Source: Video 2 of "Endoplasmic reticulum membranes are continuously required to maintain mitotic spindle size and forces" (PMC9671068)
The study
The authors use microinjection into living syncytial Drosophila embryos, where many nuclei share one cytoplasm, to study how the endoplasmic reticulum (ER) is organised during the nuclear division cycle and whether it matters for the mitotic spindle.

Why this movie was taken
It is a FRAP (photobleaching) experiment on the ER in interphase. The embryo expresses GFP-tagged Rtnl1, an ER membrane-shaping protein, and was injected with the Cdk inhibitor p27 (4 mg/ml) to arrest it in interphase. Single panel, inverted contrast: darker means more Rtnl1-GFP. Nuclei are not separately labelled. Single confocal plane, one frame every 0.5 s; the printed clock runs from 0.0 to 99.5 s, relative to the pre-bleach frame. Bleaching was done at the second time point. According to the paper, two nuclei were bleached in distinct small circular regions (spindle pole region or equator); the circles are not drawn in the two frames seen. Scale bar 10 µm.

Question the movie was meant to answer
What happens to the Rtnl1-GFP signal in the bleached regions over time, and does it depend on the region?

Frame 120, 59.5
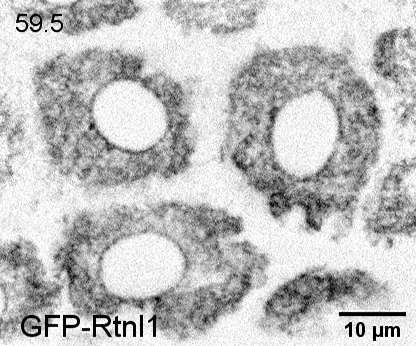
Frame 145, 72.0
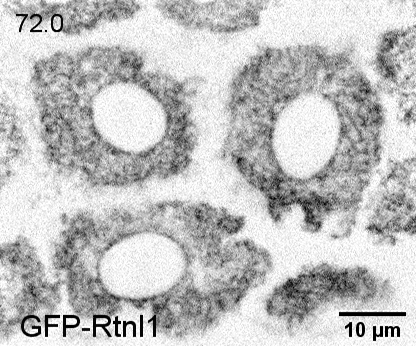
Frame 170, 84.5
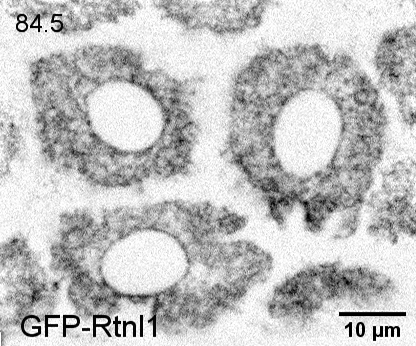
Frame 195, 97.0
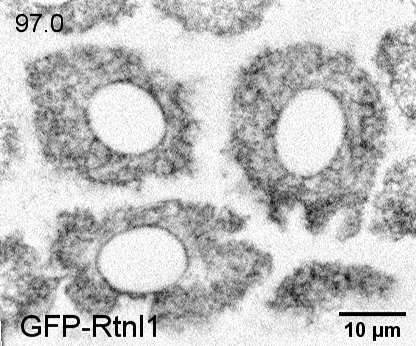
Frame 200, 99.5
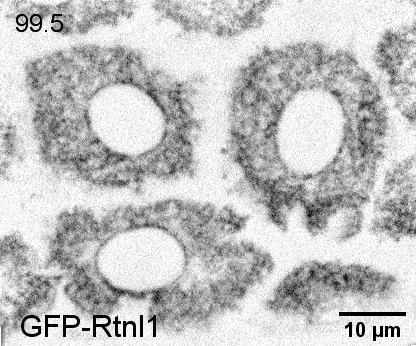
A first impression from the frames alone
Second, late refilling of the equatorial bridge after a plateau. Seen: the bridge stalls near 57-60% of its starting level until about 60 s, then reaches nearly full level by 97-99.5 s while thinning only about a tenth. The end-of-axis spot shows no comparable gain. Known: simple diffusion into a fixed bleached area slows steadily and does not restart. Inference: ER was carried into the bridge as the nucleus moved toward it, or a slow or poorly connected pool was released by remodelling. FRAP here would then report membrane advection as well as Rtnl1 mobility. Membrane entering the plane remains possible.

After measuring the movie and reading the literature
A second refilling that depends on viewpoint
In the one equatorially bleached nucleus of this movie, the patch seems to stall and then refill, but when the moving ER itself is followed the stall largely disappears, so the two-step curve probably reflects moving and deforming ER on top of steady slow refilling; the cause is not tested.

What failed or could not be run comes first. Compaction did not predict brightening in unbleached ER: only 2 of 5 shrinking patches out of 40 brightened by over 10%, and 3 dimmed. There is no z-stack, no second marker in interphase and no second interphase movie. All claims concern one equatorial nucleus.

Seen: in the frame of the nucleus, the bleached bridge reaches half its starting density by 30 s, stays there to about 60 s, then climbs to 0.77 by 97 s. A broken curve fits much better than one or two exponentials, and the first minute predicts only 0.51. Unbleached ER fades or stays level, and the other bleached spot stays near 0.6. The late rise is therefore real. 'Nearly full' is not robust: it depends on region and correction, and a fixed circle even reaches 1.19 with my approximate correction.

The stall is less robust. When one patch of ER is followed from 30 s by optical flow, the 12x9 px patch gains x1.28-1.30 in 30 s and x1.31-1.32 in the next 37.5 s, with no pause. The smallest patch slows slightly. Only the largest speeds up, x1.15 to x1.30. Much of the two-step shape thus comes from ER moving relative to the measuring region: left-side ER flows in and the nucleus advances, as the left flank loses signal.

I first argued that squeezing explains half the late rise. That was too strong. The largest patch does shrink to x0.84-0.86 after 60 s, but mainly after 80 s, later than the 62 s break, and smaller patches shrink less or not at all. Unbleached patches show an average x1.10 drift in area times density, so small gains in that quantity are not evidence. The flow method itself passed two synthetic controls. The rim of this nucleus sharpens slightly late on, so entry from other planes remains possible.

The reader's advection idea is therefore partly supported, as an inference; a released slow pool is not needed but not excluded. Two metaphase FRAP movies show no such restart.

The paper's Fig 2A shows this field only to 47 s and plots a smooth mean. Its Methods keep regions constant, and a referee's point that FRAP mixes mobility and morphology was conceded. The nearest opened paper models advection in FRAP of stress fibres. What is new is a single worked example in perinuclear ER, useful mainly as a caution. Material-frame FRAP with fast z-stacks in several interphase nuclei would decide.

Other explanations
(1) Membrane entering the single plane or a local tilt (about 20%): rim sharpness of this nucleus rises 0.225 to 0.242-0.246 late, the other two stay flat. Whole-field refocus is unlikely, since elsewhere signal falls or stays level. No z-stack: cannot be excluded. (2) Fixed region filled by ER and bright rim sliding in: contributes, but the late rise also occurs in the nuclear frame and in three depth layers (61 to 92, 47 to 81, 51 to 82). (3) Late release of a slow, poorly connected pool (about 10%): not needed by the steady small-patch gain, but slow exchange that fails to decelerate is not excluded, and no test here separates it from diffusion. (4) Noise, fading or display scaling (about 5%): rise is in raw values while references fall; display scaling of the published movie is unknown.

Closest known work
Nearest opened: PMC9639824 (passages): advection changes long FRAP curves, modelled for actin stress fibres. Same measurement problem; different structure. PMC9671068 (opened): same experiment, reshaping idea and constant-region Methods; no late rise described. PMC4331435 (passages): Rtnl1-GFP and interphase-held ER in this embryo; no FRAP in passages read. PMC11643642 (passages): notes FRAP does not reveal transport mode in ER lumen; models contraction-driven luminal flow, not bulk ER movement. PMC6932760 (keyword read, no FRAP match). PMC3415426, PMC4446327: search results only. Left as new: one worked example, in perinuclear ER, of a stall that depends on the frame of measurement.

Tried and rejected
First report compared DIFFERENT material in 30-60 and 60-97 s (patches re-placed at 60 s) and concluded that followed signal grows equally while compaction causes half the restart. Following one patch throughout weakened this: compaction is late and depends on patch size, and the small-patch rise is steady. Unbleached test of compaction: failed. Threshold nuclear tracking leaked in frames 4-23 and was replaced. Large flow survey returned nothing. Outer-edge segmentation saturates at 45 px for most collars and fails just after bleaching, so thickness is used only for the bridge after about 30 s and loosely for the left flank. Tiny-patch values vary with flow window (area sum sd up to 0.34).

